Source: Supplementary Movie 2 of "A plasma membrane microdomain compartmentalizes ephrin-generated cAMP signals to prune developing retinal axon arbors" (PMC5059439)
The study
The authors culture pieces of embryonic mouse retina, film the growing axons of retinal ganglion cells, and test whether the signalling molecule cAMP acts differently near lipid rafts (cholesterol-rich plasma membrane domains) and away from them.

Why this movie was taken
It tests local cAMP changes made with bPAC, an enzyme that makes cAMP under blue light; cell enzymes break cAMP down once the light stops. Four panels, left to right: Ctrl (no bPAC), Lyn-bPAC (targeted to rafts), Lyn-bPAC again, bPAC-Kras (plasma membrane outside rafts). The text includes a Lyn-bPAC control without blue light; one Lyn-bPAC panel is probably that control, but the labels seen do not say which. Images are transmitted-light DIC, so grey levels do not report cAMP. In the protocol, axons are filmed for about 30 min, given one to five 100 ms blue flashes 1 min apart, then filmed further; the flash time in this movie is not known. One frame per 2 min; clock 00:00 to 01:10, read as h:min. No scale bar seen.

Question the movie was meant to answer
Does switching blue light on and off change how the axons behave, and does this depend on where bPAC sits?

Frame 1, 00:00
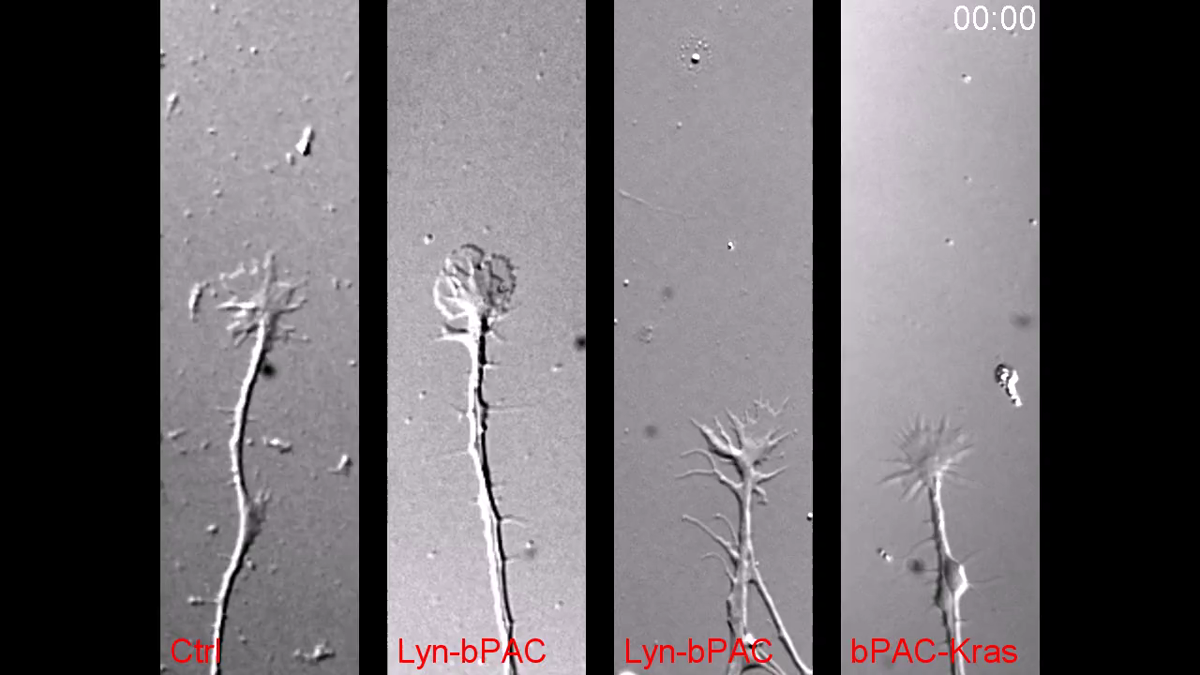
Each panel shows a retinal ganglion cell axon tipped by a growth cone, the motile structure that steers it. In growth cones generally, actin polymerises at the leading edge to push out filopodia and lamellipodia, flows rearward, and is coupled through adhesions to the substrate for traction; microtubules advance behind it and consolidate the shaft. Guidance cues tip this balance toward advance or collapse, and cAMP helps set the response. Phosphodiesterases can confine cAMP close to where it is made, so the experiment asks whether a brief pulse made by bPAC at rafts (Lyn anchor) affects the axon differently from one made at the membrane outside them (Kras anchor), with the bPAC-free axon controlling for light itself.

At this starting point all four axons end in spread, attached growth cones, so none is collapsed. The control cone is an irregular fan, the first Lyn-bPAC cone a broad, rounded veil, the second a splayed set of finger-like processes, and the bPAC-Kras cone a radial brush of filopodia. Fine protrusions also line the shafts, most prominently in the second Lyn-bPAC axon. These differences probably reflect ordinary variation between cones, so each axon must serve as its own baseline. One frame cannot show whether they are advancing.

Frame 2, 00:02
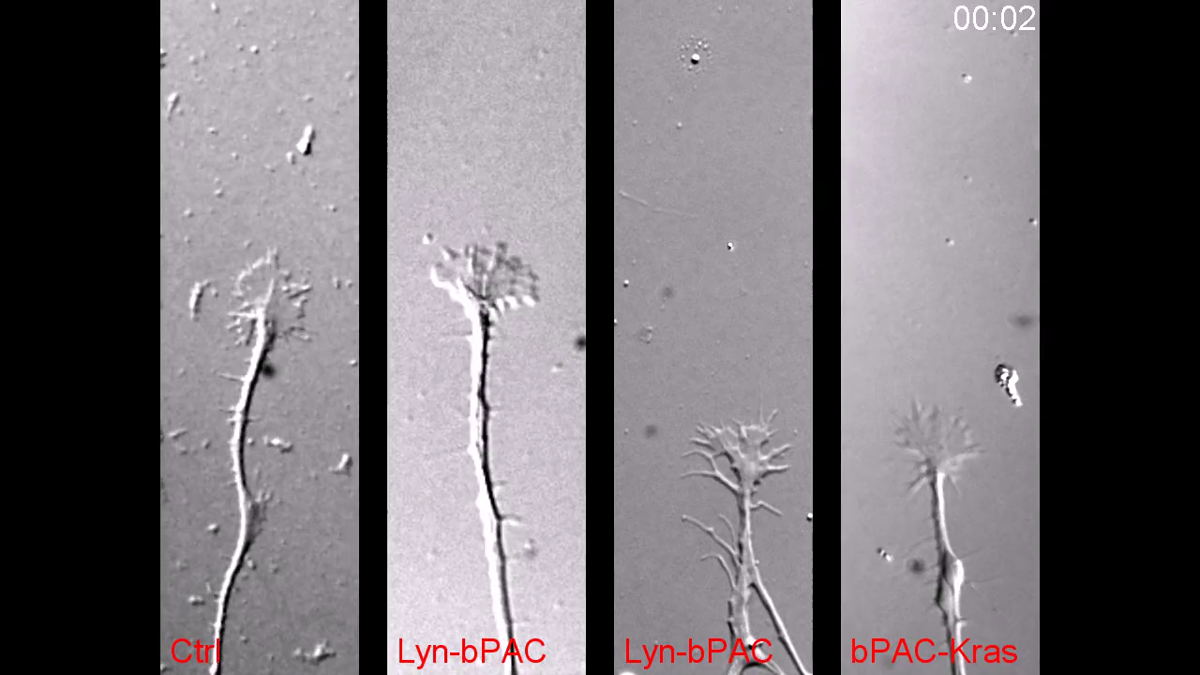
All four growth cones are remodelling their edges within two minutes, while their shafts hold course. This speed fits actin-driven protrusion and retraction, which can reshape a cone without net axon growth.

The first Lyn-bPAC cone changes most. Its rounded veil becomes a broad, ribbed fan that spreads to one side, and the stout process at its base shrinks to a faint filament. The thick shaft now reaches further into the cone although the leading edge has barely advanced, so the rear of the cone is probably being consolidated, perhaps with microtubules moving in behind the actin.

The control cone narrows and rearranges its ragged edge at about the same position. The second Lyn-bPAC cone redistributes its finger-like processes into a more even fan, and the bPAC-Kras cone's filopodia reach slightly further forward. Because the bPAC-free cone is restless too, nothing here needs a cAMP pulse to explain it; this is best read as baseline motility.

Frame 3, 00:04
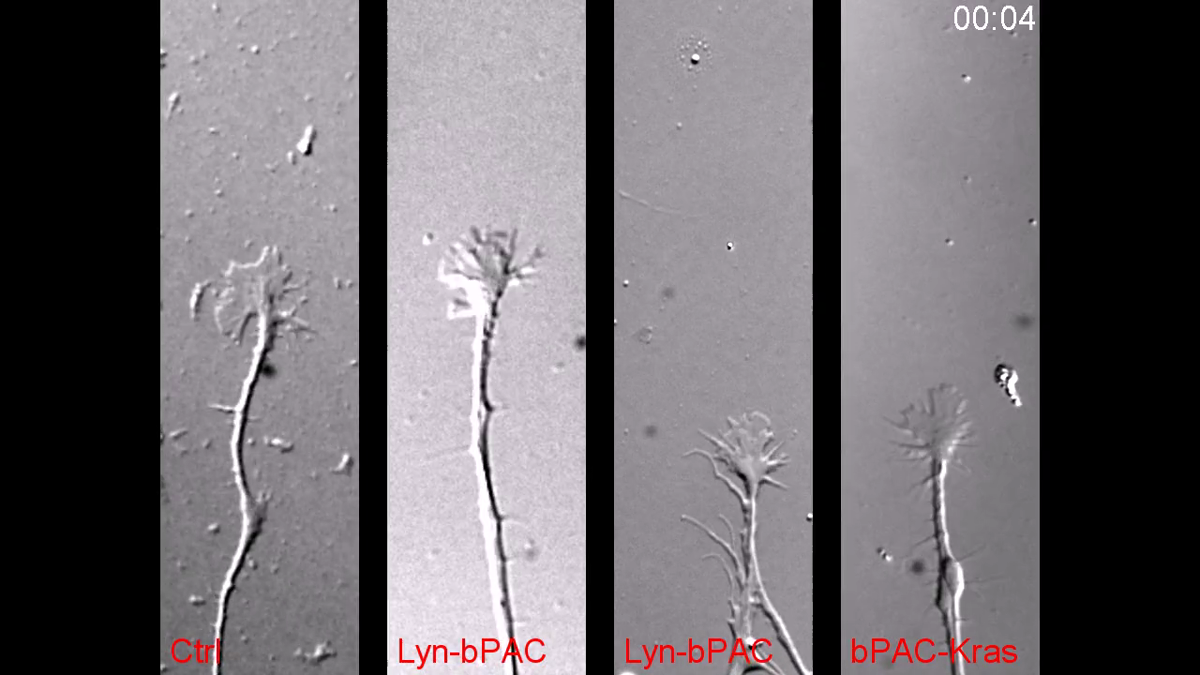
The growth cones are filling the gaps between their filopodia with lamellipodial veil, probably by branched-actin assembly between the filopodial bundles, and two are gaining a little ground. The control cone spreads a broad veil to one side where it had been ragged, but its front stays in place, so this is expansion without advance. The second Lyn-bPAC cone likewise webs its separate fingers into a smoother fan with no forward gain.

The bPAC-Kras cone joins its filopodia into a fuller fan, and both its front and its neck move forward slightly, suggesting real though small advance. The first Lyn-bPAC cone pushes its front forward while gathering its wide fan into a narrower brush, with a thick fold at one side of its base. That base is still being remodelled, so the consolidation I suggested earlier is not settled.

No cone collapses or retracts. The bPAC-free control shares the veil expansion, so ordinary motility remains the simplest reading, with no sign yet of a response specific to either cAMP source.

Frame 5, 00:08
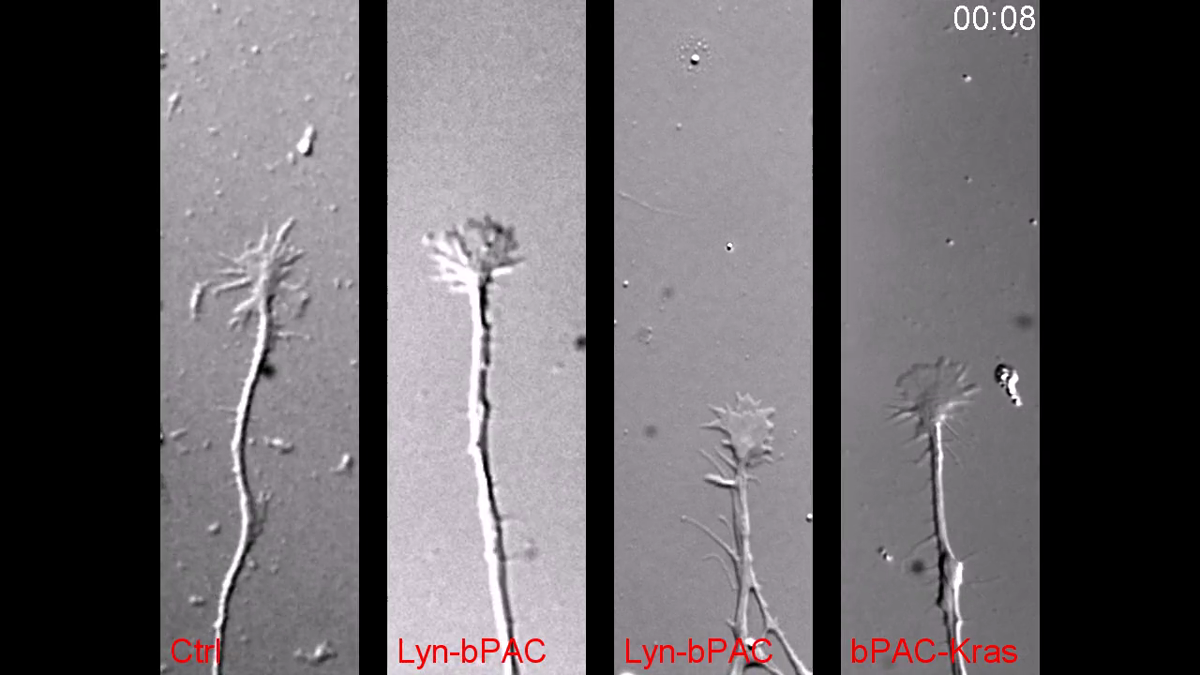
All four axons are now extending: each cone's neck moves forward along with its front, so shaft is being added behind it. Traction from actin coupled to substrate adhesions probably pulls the cones on while microtubules fill the narrowing rear.

The bPAC-Kras axon gains most, keeping a broad veil and leaving fine filopodia along the new shaft. The first Lyn-bPAC cone rounds up, then fans out again slightly further on. The thick fold at its base is gone and a clean neck has formed, which supports the consolidation I had left open. The second Lyn-bPAC cone becomes a compact, spiky veil, and several long processes at its base shorten or disappear.

The control cone loses most of its veil and becomes a splay of filopodia, yet its tip and neck still advance, so this is protrusive reorganisation rather than collapse. With the bPAC-free axon growing too, nothing separates the cAMP sources yet, and Kras's small lead fits variation between axons.

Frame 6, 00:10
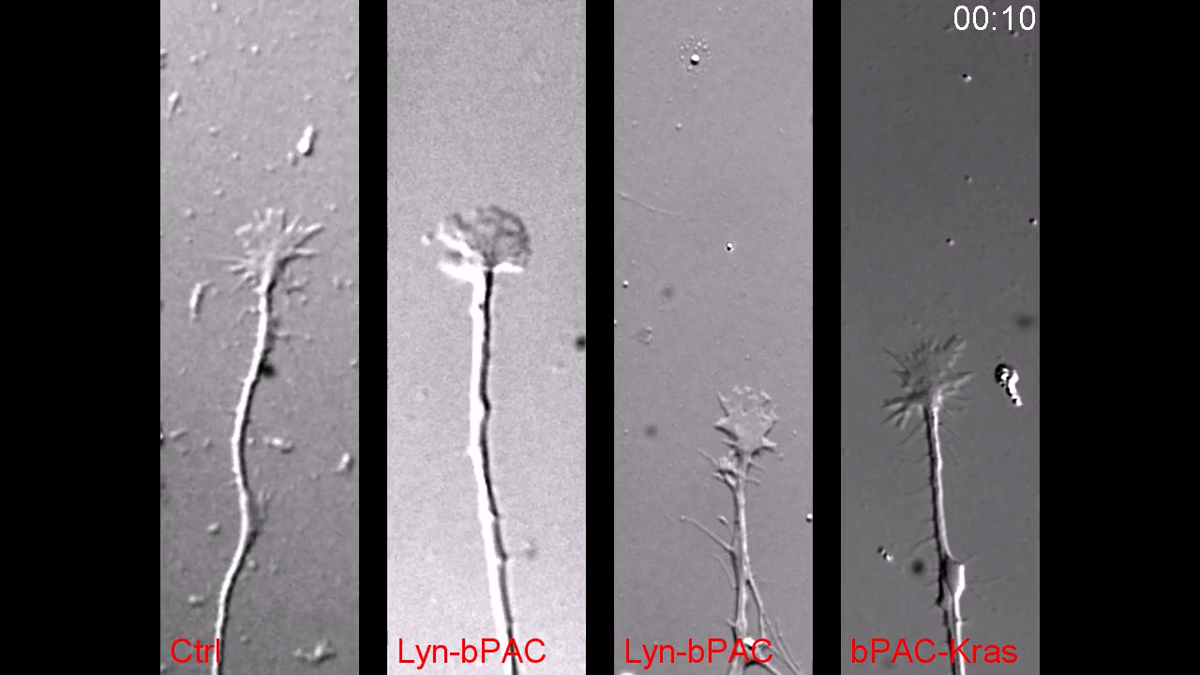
All four axons keep extending, and each growth cone is trading filopodia for veil, or the reverse, while its neck moves forward. This is probably the normal cycle of actin protrusion and rear consolidation, rather than a change of state.

The bPAC-Kras axon again gains most at its tip. Its smooth fan breaks into a star of filopodia, probably because the veil between actin bundles withdrew or the bundles outgrew it; the panel's darker background may affect how visible the thin veil is. The first Lyn-bPAC cone does the opposite, gathering its splayed fingers into a rounded veil as its neck advances. The control cone also gathers its splay into a tighter fan and moves forward.

The second Lyn-bPAC cone creeps ahead more slowly. The stout process behind its neck breaks up into short spikes, and the branching strands further back thin, so lateral protrusions are still being remodelled.

No cone collapses, and the bPAC-free axon is still growing, so a response to cAMP at either site is not yet apparent.

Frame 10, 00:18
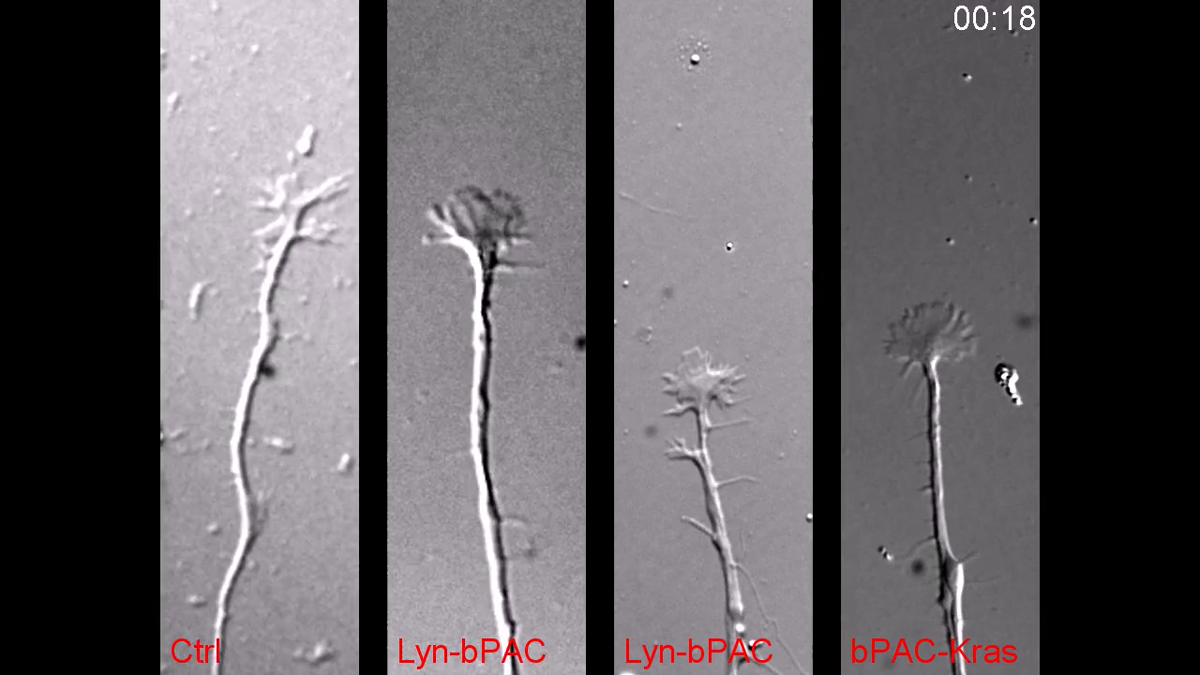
All four axons keep extending, each neck following its front, so growth cone engorgement and shaft consolidation are still keeping pace with protrusion. The second Lyn-bPAC axon has sped up and now gains about as much as the control and bPAC-Kras axons, while the first Lyn-bPAC axon gains least; Kras's early lead therefore looks like variation.

The control cone loses its veil and the thick shaft pushes into a forked front, as if one side were being selected, and growth veers that way. Fingers soon return around it, so this is not collapse. The bPAC-Kras star refills into a compact, rounded fan. The first Lyn-bPAC cone throws out a stout basal process that thins to a filament left on the new shaft.

In the second Lyn-bPAC axon, the spiky cluster behind the neck persists as a short side process with its own fingers, perhaps a nascent branch. Its shaft swings sideways, probably as tension and adhesions shift.

Steady growth everywhere still shows no site-specific cAMP response.

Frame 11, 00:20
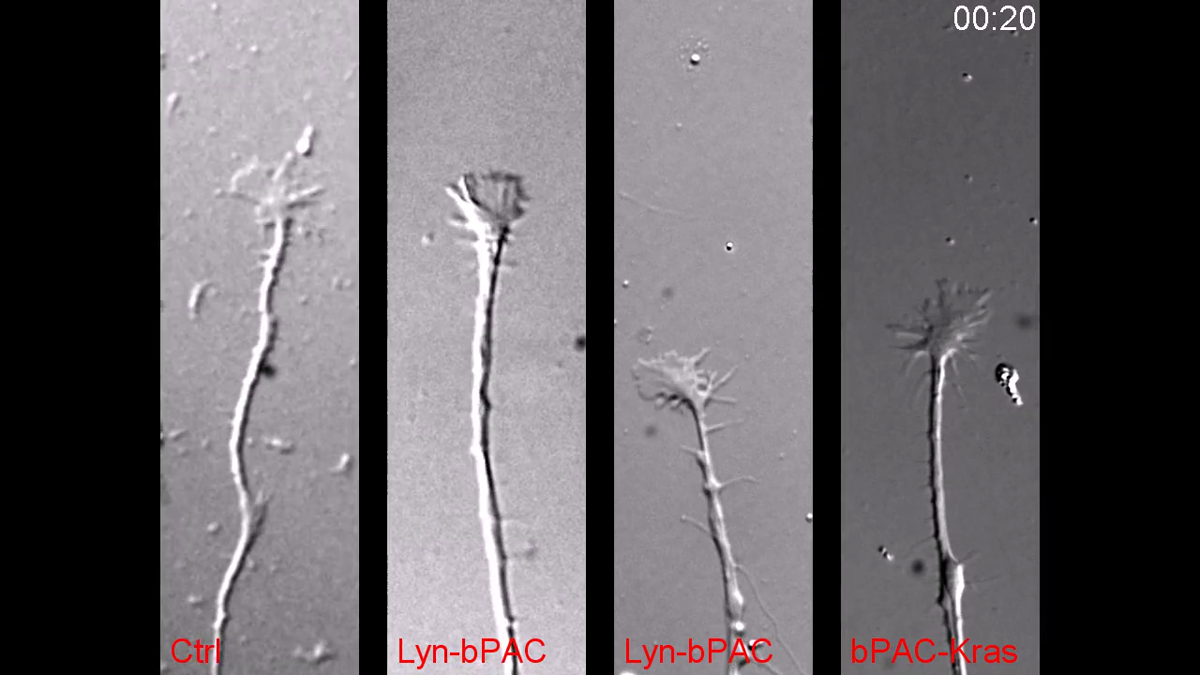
The growth cones are re-aiming as well as extending, probably because filopodia on opposing sides compete for adhesion and traction and neither side has been stabilised for good. The control cone withdraws the stout arm it had pushed to one side and spreads a thin, flat splay of fingers both ways. Its shaft now ends bluntly behind the splay and has straightened, so the side selection I suggested at 00:18 did not hold.

The second Lyn-bPAC cone swings its veil to one side with almost no forward gain. The side process behind its neck has shrunk to short spikes, which weakens the nascent-branch idea.

The first Lyn-bPAC cone narrows and moves forward with its neck, losing most of its long basal filament. The bPAC-Kras fan breaks into filopodia again, its front gaining more than its neck.

None collapses, and the bPAC-free cone reorganises as much as any, so a site-specific cAMP response is still not evident.

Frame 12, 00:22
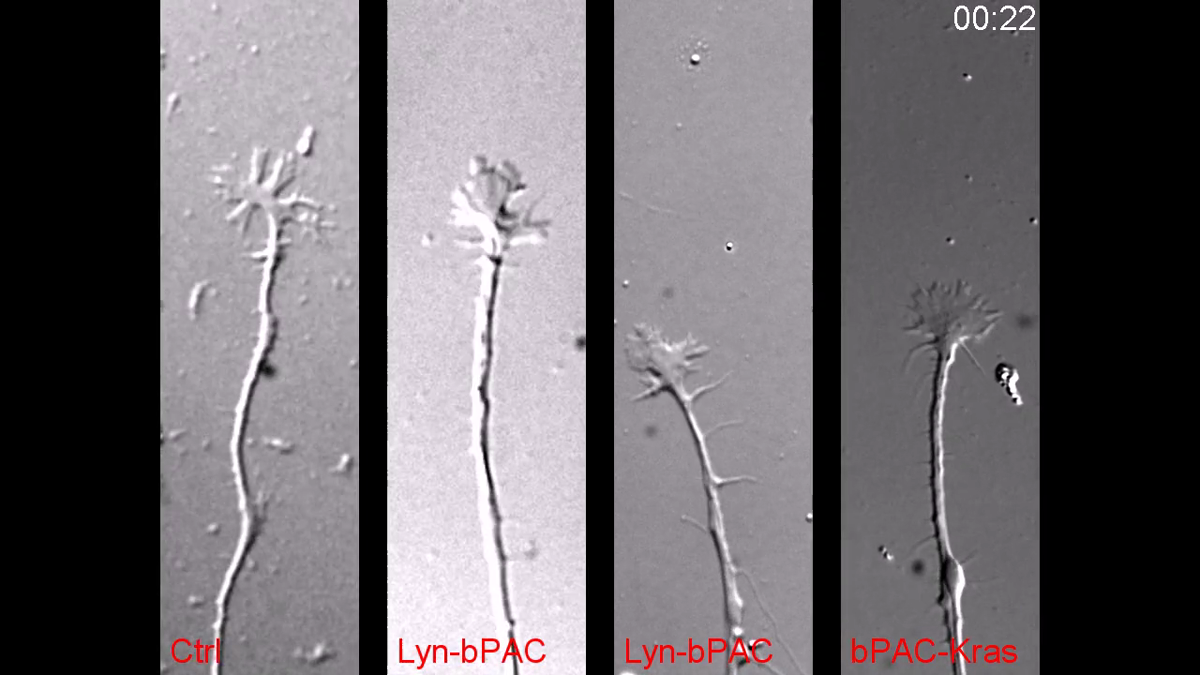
The growth cones are running through protrusion and consolidation out of step with one another. In the bPAC-Kras axon the neck and thick shaft move forward while the front barely moves, so the shaft is catching up with the protrusion made before 00:20, probably as microtubules and organelles fill the rear. Veil also refills between its filopodia.

The second Lyn-bPAC axon turns its sideways swing into growth: front and neck both advance in the new direction and the shaft bends after them, suggesting that side has gained better traction.

The first Lyn-bPAC cone pushes its front on as a lobed veil, but fingers now sprout on both sides of its base and the blunt shaft end lies further back than the former neck. Its rear has probably re-expanded, so the consolidation there is reversible.

The control cone replaces its thin splay with stout radial fingers, with little advance. No axon retracts, and the four differ in timing rather than by cAMP source.

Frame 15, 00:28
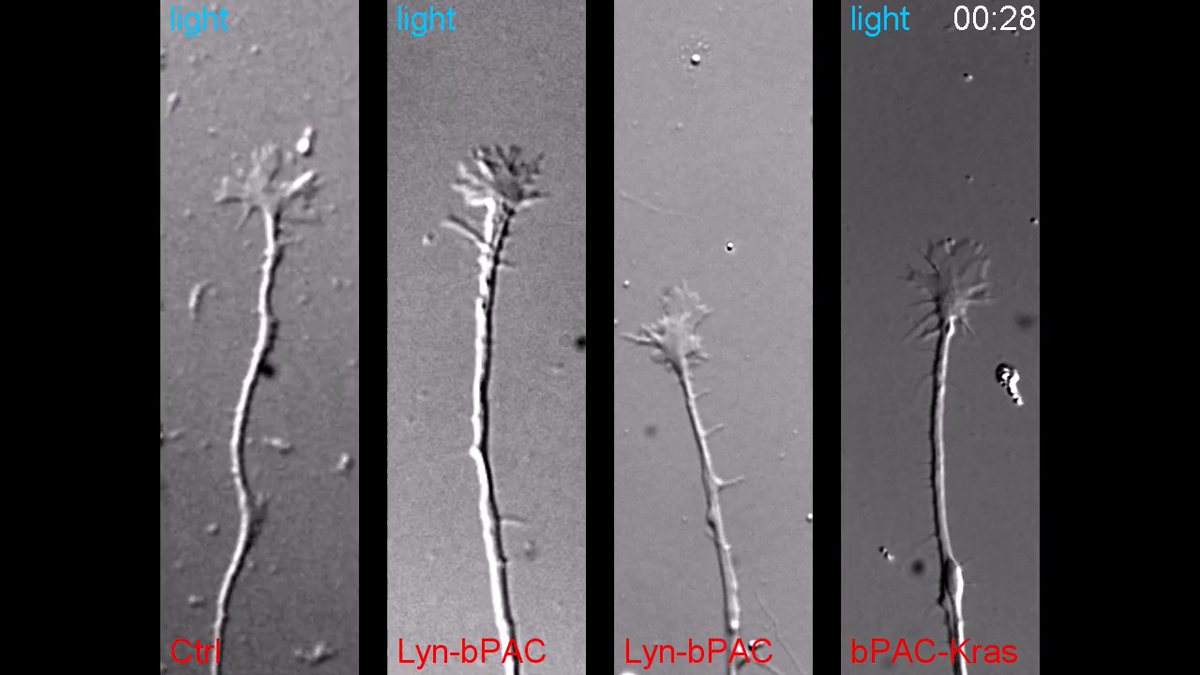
The blue-light period begins: the light label now marks the control, first Lyn-bPAC and bPAC-Kras axons but not the second Lyn-bPAC axon, which is therefore the unlit control. My earlier remarks about no cAMP response describe only the baseline before the first labelled light.

All four axons enter this test with spread growth cones, and no collapse is visible in this first lit frame. If bPAC is active, cAMP should now be rising at rafts in one axon and outside them in another, but effects on the cytoskeleton may need more time.

Before the light, the bPAC-Kras and unlit Lyn-bPAC axons gained most. The unlit cone pushed arms to both sides, then shortened them and sent a lobe straight ahead, so its sideways turn did not hold. The first Lyn-bPAC axon mainly consolidated its re-expanded rear, leaving a side process on new shaft. The bPAC-free control regained veil with little advance, so slow growth there predates illumination.

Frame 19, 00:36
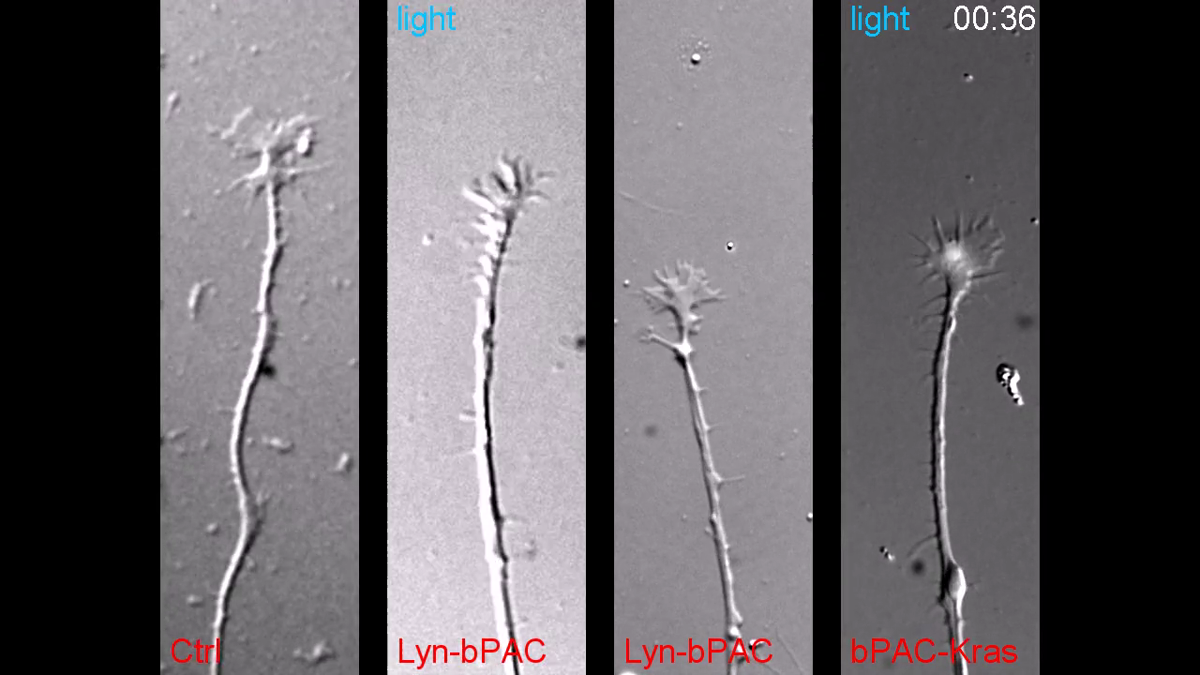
The first Lyn-bPAC axon, with cAMP presumably rising at rafts, stops advancing and begins to lose its growth cone. Its broad fan first closes into a compact veil, then narrows stepwise into a small brush of stubby fingers, while its front slips back slightly and short spikes line the former neck. The rear is thinning without the front gaining ground, unlike the earlier veil cycles. Local cAMP may be weakening leading-edge actin assembly or adhesion, so this could be early collapse, but the shaft has not clearly retracted and the cone could still recover.

The other axons keep extending. The bPAC-free control advances through its lit period, but its light label showed only from 00:28 to 00:32 while the two lit bPAC axons are still labelled at 00:36, so it tests light alone at a probably smaller dose. The unlit Lyn-bPAC cone also gains ground, leaving a stout side process at its new neck. The lit bPAC-Kras axon advances at front and neck, though its veil gives way to radial filopodia; the bright centre may be drifting debris. This first divergence favours a raft-specific response, from one axon each.

